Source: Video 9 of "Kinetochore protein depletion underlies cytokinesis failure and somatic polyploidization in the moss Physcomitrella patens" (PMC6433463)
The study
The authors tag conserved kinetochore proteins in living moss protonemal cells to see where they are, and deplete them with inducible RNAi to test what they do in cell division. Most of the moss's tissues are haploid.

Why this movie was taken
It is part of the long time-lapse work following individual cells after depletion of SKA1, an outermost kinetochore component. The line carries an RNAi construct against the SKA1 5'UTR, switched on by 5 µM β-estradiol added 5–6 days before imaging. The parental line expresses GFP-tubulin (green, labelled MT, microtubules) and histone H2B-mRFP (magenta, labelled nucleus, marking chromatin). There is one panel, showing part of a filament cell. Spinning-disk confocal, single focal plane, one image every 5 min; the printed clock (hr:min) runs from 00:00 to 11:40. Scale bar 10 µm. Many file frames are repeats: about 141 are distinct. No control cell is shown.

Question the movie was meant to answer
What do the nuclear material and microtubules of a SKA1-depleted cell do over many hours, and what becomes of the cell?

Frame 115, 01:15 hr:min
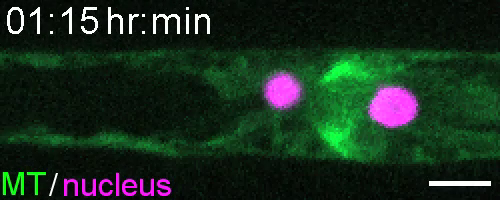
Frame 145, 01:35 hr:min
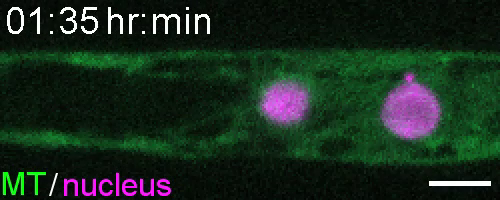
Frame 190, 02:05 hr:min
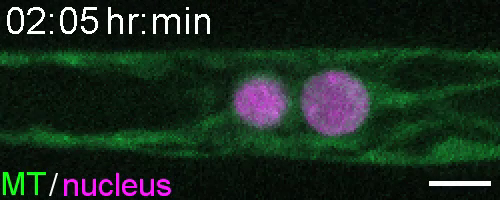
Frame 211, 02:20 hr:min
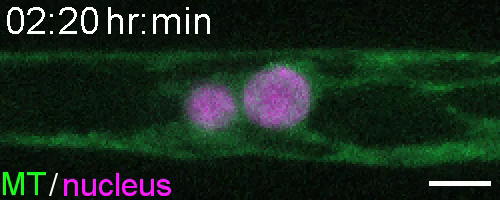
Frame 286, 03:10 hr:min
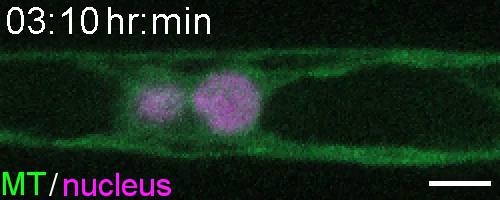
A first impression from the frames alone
Both phragmoplasts collapse on nearly the same schedule although the amount of stray chromatin differs. Seen: microtubules spread to or nearly to the side walls (01:15; 11:10), then dense arrays are gone by 01:20 and 11:15-11:20, about 20-30 min after anaphase onset each time. The first division had only small stray spots; the second had a large hooked body amid the midzone. Known from the study: lagging chromosomes lasting 6 min or more go with failed cytokinesis. Inference: if physical obstruction alone stopped the plate, the small-spot case should have been milder or later. A similar timing suggests that phragmoplast life is timed by the cell cycle, or that SKA1 loss affects the midzone or plate maturation independently of how much chromatin is trapped.

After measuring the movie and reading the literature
Moss cell probably fails to divide twice running
In the one SKA1-depleted moss cell filmed, the wall-building microtubule array came close to the side walls and vanished within about 15-30 minutes in 2 of 2 divisions, and a nucleus later passed the old division plane both times; two similar intervals in one cell do not show a fixed clock, and the cause was not tested.

What could not be tested comes first: no plate dye, z-stack or rescue cell accompanies this movie, which shows one cell. The cause of failure is therefore untested.

The cell separates its chromosomes twice, and each time a phragmoplast, the array that builds the new wall, forms and disappears. The observation is confirmed in 2 of 2 divisions. In the first, the dense array is present at 01:15 and gone at 01:20; in the second it is full at 11:10, 23% remains at 11:15 and almost nothing at 11:20. Lifetimes are 15-25 and about 20-30 min, so 'nearly the same' holds only within one or two frames. Stray chromatin differs about fivefold in the best frames, subject to saturation and a single plane.

The inference from this does not follow. The paper relates failure to how long chromatin stays in the midzone, and says one visible chromosome suffices. Residence here is bracketed at about 10-20 min both times, if the first spot stayed in the midzone. The authors already prefer a NoCut-like signal to simple obstruction.

The other movies are mixed, but do not show one schedule. Of 3 failing cells in Videos 7 and 8, two keep a dense array to about 46-56 min after anaphase onset. The third loses it about 20 min after its chromosomes separate, which fits a timer starting at clearance. I cannot exclude such a timer. A direct role of SKA1 is less likely: the SKA1 cell with minor lagging forms a plate (1 of 1), and the paper reports completion in 3 of 3 SKA1 cells with short delays.

Two further details concern fate. A nucleus passed the old division plane after both divisions; after the second, the left nucleus moved from x 198 to 275 past a plane near 258, with the wall stationary. By the paper's criterion, unrestrained nuclear movement, the second cytokinesis probably failed. Figure 3B stops earlier, and the text calls such events the next cell division. Also, these arrays came within about 1-2.5 µm of the cell edge, further than in the 3 failing cells of Videos 7 and 8, although one of those shows faint late patches near the wall. No plate was imaged, so late plate failure is only a suggestion.

The nearest known work is the source paper itself. What is left as new is small: one cell that probably fails cytokinesis twice. FM4-64 z-stacks every 30-60 s in many re-entering binucleate cells would test it.

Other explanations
1. A timer sets phragmoplast lifetime regardless of chromatin. For: 2 of 2 intervals here are similar; the failing SKA1 cell of Video 8 loses its dense array at about 44 min on the movie clock, about 20 min after its chromosomes separated at 22-24 min. Against: from anaphase onset the failing SKA1 cell of Video 7 keeps it to about 46-48 min and the failing CENP-A cell to about 56 min as a focused array; tubulin persists at the wall past 36-46 min in 2 completing cells (control, CENP-A). A timer starting when chromatin clears is not excluded: it would be about 20 min (Video 8 SKA1), 18 or more (CENP-A) and about 35 (Video 7 SKA1). About 15%.

2. SKA1 acts directly on midzone or plate. For: both divisions are in a knockdown; no rescue cell was followed for lifetime. Against: 1 of 1 SKA1 cells with minor lagging in Video 8 forms a plate, with tubulin at the wall to about 38 min; the paper has 3 of 3 SKA1 cells with short lagging completing and similar failure for CENP-A and CENP-X. About 5%.

3. Chromatin as a purely physical plug. For: it sits in the array. Against: the whole array is lost; the paper reports abnormal overlaps across the phragmoplast in 12 of 12 failing cells. About 10% as sole cause.

4. Focus or sampling. It cannot explain nuclei crossing the plane, but a short-lived or out-of-focus wall remnant could be missed.

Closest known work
Nearest: PMC6433463 (source, opened): same line and same failure. It reports residence and outcome; what is left is the array timing in this cell, its near-wall spread, and the probable second failure.

PMC9971157 (opened): PP2 blocks proper phragmoplast formation in moss, giving no plate and binuclear cells with later nuclear fusion. Same outcome; drug-induced and without an expanded array.

PMC4171706 (opened): myosin VIII and actin loss in moss give uneven plate deposition and altered phragmoplast guidance; no lagging chromatin.

Abstract only: PMC11074315, Arabidopsis alpha-Aurora mutant, late disk-to-ring transition; PMC7866812, katanin in timely disappearance of phragmoplast microtubules. The search was limited to open-access abstracts (6 searches).

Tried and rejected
A fixed tubulin threshold (110) was swamped by cortical tubulin and replaced by thresholds relative to cytoplasm. Two montages failed on panel size and were redone. Video 6's SKA1 row ends with the phragmoplast present. Stage drift was rejected as the cause of nuclear crossing.

Measurements that limit or oppose my reading: Video 8's failing SKA1 cell fits a roughly 20 min interval after separation. Video 7's failing CENP-A cell has faint near-wall patches at about 62-70 min and its area measure falls only by about 74 min; the failing SKA1 area measure rebounds at 66-68 min, so late values are not clean. Panels in Videos 7 and 8 are display-saturated and contain chloroplast signal and label text. The completing SKA1 row in Video 7 ends at 18 min, so it gives no lifetime.

